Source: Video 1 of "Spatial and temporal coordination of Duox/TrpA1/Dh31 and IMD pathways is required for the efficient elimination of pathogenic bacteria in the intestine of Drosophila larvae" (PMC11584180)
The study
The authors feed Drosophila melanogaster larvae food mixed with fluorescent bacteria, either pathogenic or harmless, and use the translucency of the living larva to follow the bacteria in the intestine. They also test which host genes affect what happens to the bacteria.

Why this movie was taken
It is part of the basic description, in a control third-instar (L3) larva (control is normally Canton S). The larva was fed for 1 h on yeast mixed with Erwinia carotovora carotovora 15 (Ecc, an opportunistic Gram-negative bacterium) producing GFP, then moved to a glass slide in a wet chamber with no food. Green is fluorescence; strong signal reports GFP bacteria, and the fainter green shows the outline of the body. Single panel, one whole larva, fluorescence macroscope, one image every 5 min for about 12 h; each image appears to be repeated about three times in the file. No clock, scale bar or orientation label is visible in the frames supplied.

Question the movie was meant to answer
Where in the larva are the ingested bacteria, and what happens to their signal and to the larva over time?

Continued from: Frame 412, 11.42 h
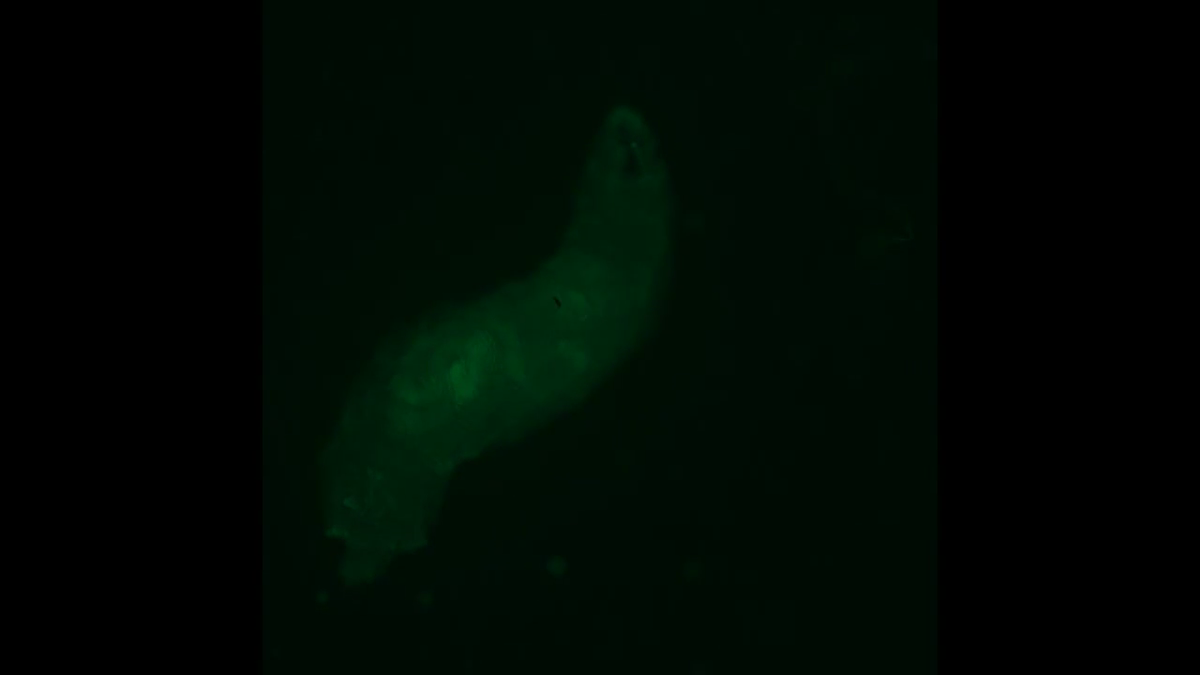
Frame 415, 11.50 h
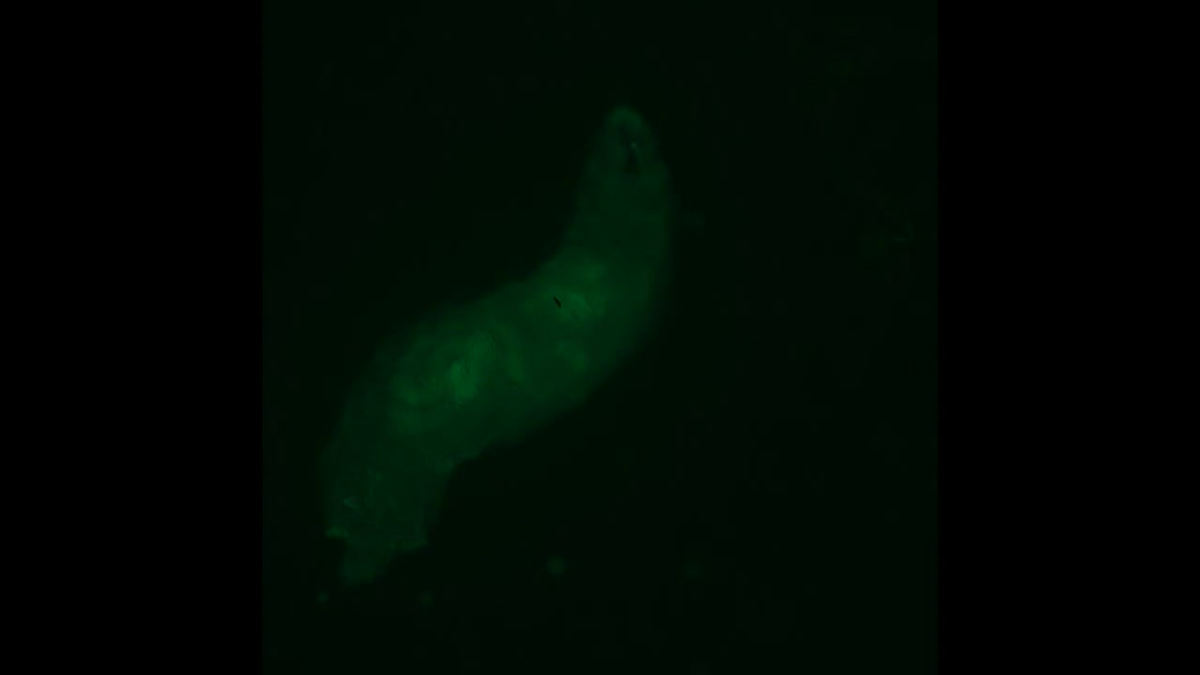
The anterior gut is regaining some weak fluorescence while the body wall stays still. In these five minutes the faint patch beside the cuticular speck brightens and widens, nearing the brightness of the posterior coil, and a second, more diffuse patch becomes clearer just ahead of it, toward the head. The speck, the trunk outline and the posterior gut patch hardly change, so neither posture nor a general rise in brightness explains this.

The site was flat for most of the preceding hour and then brightened by nearly half within about 10 min. Dividing bacteria would instead ramp up gradually over their generation time, so growth is a poor explanation. Visceral muscle may be bringing a gut fold closer to the surface or shifting dilute fluorescent contents forward. Rising luminal pH could also restore some quenched GFP, or tissue autofluorescence could change, perhaps as gut physiology falters.

The signal is still far weaker than the original saturated mass, so it does not overturn the loss of most Ecc signal. It does warn that some fluorescent residue, and perhaps a few bacteria, may remain in this animal.

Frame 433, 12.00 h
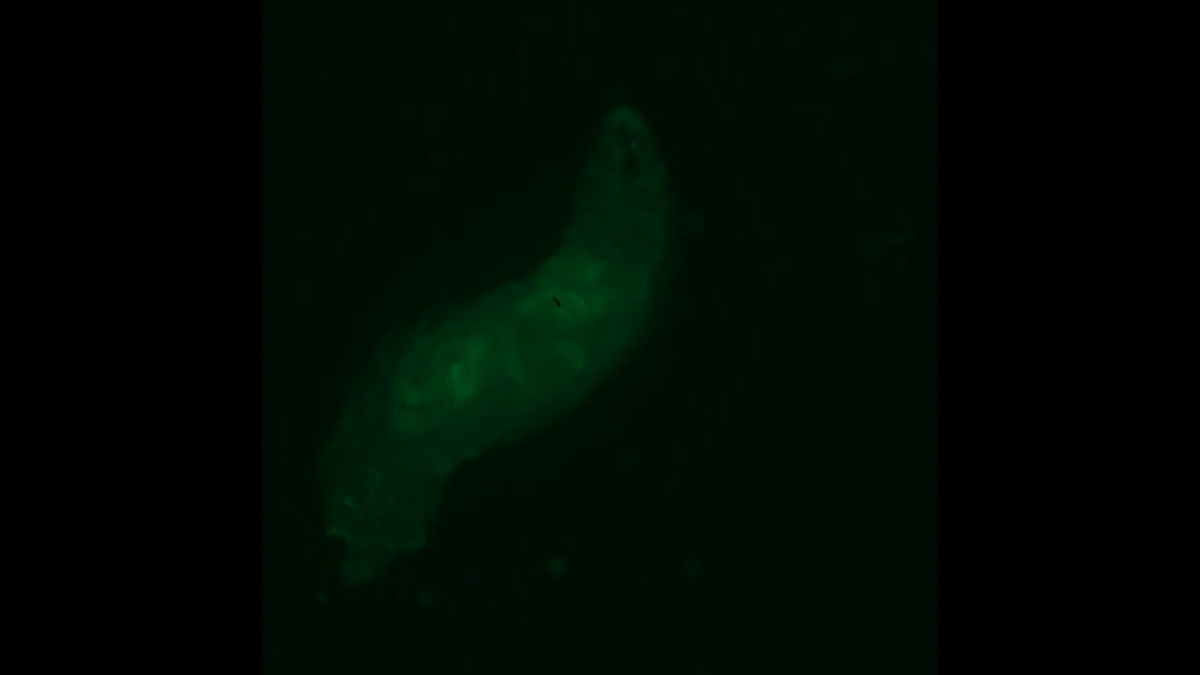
The anterior gut's weak fluorescence spreads but does not build toward the original Ecc signal, while the larva stays still. Between 11.50 and 11.75 h, the patch beside the cuticular speck widens to both sides of it, and the patch ahead reaches toward the body wall. Both then nearly level off. The speck, body outline and posterior gut patch hold their places, so the change is local.

A quick rise followed by spread without much brightening fits a fold settling nearer the surface or dilute contents shifting, perhaps by residual visceral muscle activity or passive relaxation. A partial pH rise, leakage of residual GFP or a change in tissue autofluorescence is also possible. Sustained bacterial growth should keep brightening the site, so the levelling argues against it, although half an hour is too short to exclude it.

Overall, the larva held Ecc anteriorly, kept the signal high for about 1.4 h, lost half of it by about 2.1 h and nearly all by 2.5 h, without visible expulsion. Killing remains likeliest; whether the motionless larva is still alive is unresolved.

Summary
The larval gut moves food by visceral muscle while its epithelium can attack bacteria; from other work, its weapons include reactive oxygen species and antimicrobial peptides. From 0.00 h this larva holds its Ecc as one compact mass in an anterior gut segment, probably anterior midgut. Its body wall extends and contracts, and the loaded loop slides back and forth beneath the cuticle without passing a bright plug backward. The signal rises slightly in the first 20 min and stays high until about 1.4 h. It then fades to about half by 2.1 h, still in the same place, and collapses to about 1% by 2.5 h. During the collapse the mass shrinks from both ends, a faint lit tube links it to the next loop, and a coil farther back brightens slightly until about 3.1 h, far too little to account for the loss. No bright deposit appears outside. Killing with GFP breakdown is the likeliest cause, probably with onward release of the remaining contents; dilution or acid quenching could contribute. Brief stretches shift and refold the coil for hours, the last at about 8.83 h, and no bright mass returns. From 11.42 h weak fluorescence appears near the old anterior site within about 10 min, then nearly levels off by 12.00 h.

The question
The movie answers the question partly. It shows location clearly: frames at 0.00, 1.00 and 1.83 h place the bright Ecc signal in the same anterior segment despite changing posture. It also shows the signal's fate clearly: fading from about 1.4 h, nearly gone by 2.5 h, and still absent as a bright mass at 7.08 and 12.00 h. It does not by itself prove what happened to the bacteria, and saturation hides part of the decline. Companion movies of the study help. Ecc stays bright anteriorly for 12 h in a Rel mutant, so prolonged imaging need not abolish the signal, and stays bright in the posterior midgut of a TrpA1 mutant, so a large live load released backward should have been visible here. Lasting acid quenching is also unlikely, because the larval acidic zone is followed by neutral to alkaline gut (PMC4890030). Retention is well supported, but its mechanism is not shown. The larva moves clearly until 8.83 h and outlasts the signal; its survival to 12 h is unresolved.

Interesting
1. The Ecc signal fades slowly for about 40 min, then collapses in about 25 min. Killing in place followed by release of what remains into the next loop could do this; in the companion movie with Bt and an inert dye, the dye spreads into the next loops and persists as the bacterial signal disappears. I am confident of the two-step timing, less of the cause. Unsaturated imaging with a pH-insensitive reporter, plus plating dissected gut segments at 1, 2 and 3 h, would test it.

2. The loaded loop slides forward when the head extends and backward when it contracts, yet retains its bacteria. The foregut probably tows the midgut, and thoracic alary-related muscles that tie the midgut to the exoskeleton (PMC10822924) may limit or transmit the movement. A valve-like narrowing is described at the end of the anterior midgut (PMC2933646) and could be the block, but that is a guess here. The coupling is fairly certain, though body rolling contributes. Labelled muscles and faster imaging, with contraction inhibited, would test it.

3. Weak anterior fluorescence returns in a step after the larva has become still. The abrupt rise and plateau argue against bacterial growth; a shifting fold, rising pH, leaking residue or autofluorescence could explain it. I am confident of the brightening, unsure of its source. Late plating, a pH dye and larvae given no GFP bacteria would help.

